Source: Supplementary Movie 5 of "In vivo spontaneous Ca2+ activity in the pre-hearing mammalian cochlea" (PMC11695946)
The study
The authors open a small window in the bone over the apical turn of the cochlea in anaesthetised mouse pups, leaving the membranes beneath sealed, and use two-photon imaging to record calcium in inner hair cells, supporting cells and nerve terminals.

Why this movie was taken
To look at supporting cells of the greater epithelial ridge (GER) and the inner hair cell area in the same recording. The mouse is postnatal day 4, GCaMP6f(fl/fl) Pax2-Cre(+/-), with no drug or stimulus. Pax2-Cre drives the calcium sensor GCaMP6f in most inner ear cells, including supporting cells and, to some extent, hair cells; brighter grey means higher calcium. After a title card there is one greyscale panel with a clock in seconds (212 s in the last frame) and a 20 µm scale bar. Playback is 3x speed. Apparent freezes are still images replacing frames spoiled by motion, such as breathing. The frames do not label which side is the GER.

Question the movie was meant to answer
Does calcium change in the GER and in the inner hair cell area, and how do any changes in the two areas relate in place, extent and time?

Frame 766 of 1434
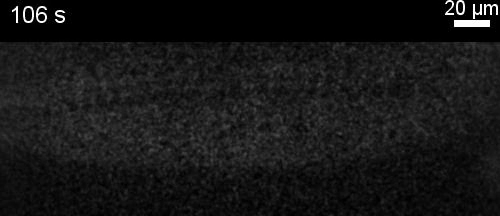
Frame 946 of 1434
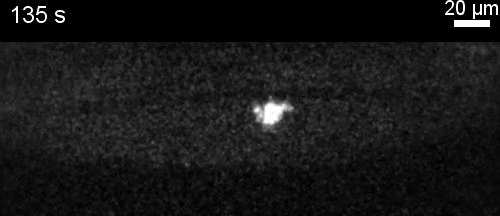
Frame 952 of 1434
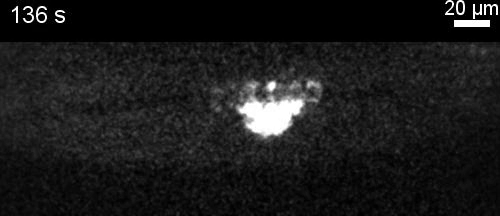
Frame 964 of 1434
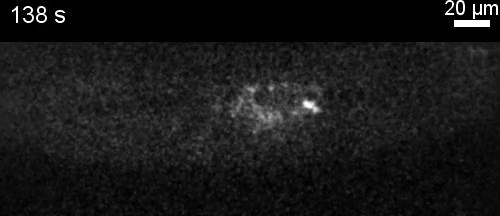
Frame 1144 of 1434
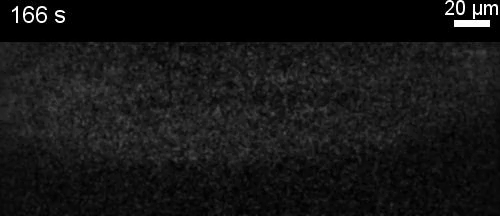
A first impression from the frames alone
A single cell-sized source glows for seconds before igniting a wave. After about 80 s of silence a spot about 6 µm across appears at 131 s and stays small for about 2 s. It then grows to a 22 µm patch by 135 s and about 37 µm a second later, recruiting the row. Other ridge patches reached full size within about a second of first appearing. The delay followed by explosive growth suggests a threshold for ATP or IP3 and identifies a possible pacemaker or trigger cell at the border (inference). A motion freeze hides part of the delay.

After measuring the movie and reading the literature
Two neighbouring flashes before one calcium wave
In one of nine calcium waves in a newborn mouse cochlea, a cell-sized spot beside the hair cells flashed and faded, then a spot about one cell away lit up and the wave grew from there, so a single slow-burning trigger cell is not what the recording shows.

Before hearing begins, supporting cells beside the inner hair cells make spontaneous calcium waves. The first reader saw one cell glow for about two seconds and then ignite a wave, and proposed a pacemaker crossing a threshold. What could not be tested: no perturbation, ATP signal or second focal plane is available, so cause and mechanism stay open. The test for repetition came out negative: none of the other eight patches in the recording has such a prelude.

The slow start itself is real. After about 81 s without a detected event, a spot appears at 131.1 s. Active area stays below 250 pixels until 134.0 s, then rises to 917, 2162 and 3901 in half-second steps. Other patches grew within one or two sampling steps, though some began during motion freezes.

The single source is not real. There are two spots about 6 um apart. The first is 20.8 SD above baseline at frame 934 and 2.5 SD at 937, when its neighbour appears at 13.9 SD; the patch grows around the neighbour. Image shifts are at most 2 pixels (3 in raw frames), against 11 pixels between the spots.

The freeze could be examined because Supplementary Movie 3 is the same recording with an unprocessed panel. The first spot peaks inside the freeze at 16 SD and falls to baseline before the neighbour appears at 12.4 SD. Surrounding brightness is normal during that fall, but a breathing movement overlaps the first spot's rise, so its onset and peak are uncertain. The authors' temporal smoothing blurs the two spots into one apparent glow.

The best reading is a hand-over between two probable border cells 1.3-2.1 s apart, the second starting the wave. That the first caused the second is inference from one event. Coincidence or a hidden process outside the plane is not excluded. A small long-lasting glow does not predict a wave: two other isolated spots made none, one lasting 4.4 s.

The paper does not describe this. Its Methods exclude isolated single-cell transients; Figs 4 and 5 and Supplementary Fig. 7 show no seed. The kind of event is known: in P4 explants, adjacent inner border cells fire in sequence at about 2 um/s, near the 3-5 um/s estimated here. What is left as new is one in vivo example followed by a broad wave. Raw recordings from the paper's 20 mice could count how often this occurs.

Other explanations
1) One pacemaker cell smouldering to threshold (first reader): against it, S1 falls to baseline in raw data and growth starts 6 um away. For it, a weak residue at S1 in smoothed frames (3.1-5.6 SD), explicable by temporal filtering or real residual calcium. A single-cell threshold could still apply to S2, alone about 0.9 s, but is untested. About 5%.
2) One cell displaced by movement: shifts at most 3 px against 11 px; both sites bright in frame 946. Raw registration during the S1 phase is weak (r 0.33 at best, 0.27 at 11 px), so this rests mainly on the processed movie. About 4%.
3) Process above or below the single focal plane, S1 and S2 being cross-sections: not excluded (single plane). About 20%.
4) Coincidence: few isolated spots make it unlikely, not excluded; about 12%.
5) Freeze artefact: the frames are repeats, but raw frames show a pulse inside the freeze.
6) Temporal smoothing: the authors' 3D Gaussian filter overlaps S1 and S2 at frame 1353 (10.3 and 8.1 SD processed; 2.4 and 0.5 raw), giving the impression of one glow.

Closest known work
Nearest: PMC8455828 (opened). Same: P4 mouse, spontaneous transients in adjacent inner border cells in sequence at about 2 um/s, subsiding after 1-3 cells. Differs: explant, transients often over 10 s, no broad wave after the sequence in the passages read. Left as new: one in vivo instance where such a sequence is followed by a broad wave growing from the second spot. PMC13402436 (passages opened): rat explants, hotspot waves initiated from individual supporting cells; no two-cell delay in the passages read. PMC13237392 (passages opened): review; what initiates ATP release is listed as unaddressed. PMC7618385 (passages opened): in vivo waves under other anaesthetics, isolated-cell transients again excluded. PMC7015667, PMC6484507, PMC5242392 (passages opened): purinergic and connexin mechanism, no seed timing found. PMC6312409: abstract only.

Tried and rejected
Repeat of the relay in the other 8 patches: not found. Drift and general dimming as causes: rejected, except at the movement frame itself. Freeze hiding continuous growth: rejected from raw frames. Movie 3 as independent replicate: rejected, same recording. Long small glow as predictor of ignition: rejected, a 4.4 s spot made no wave. Isolated spots as 'failed ignitions': dropped, untestable here. Post-ignition brightness not used: display saturates at 255.

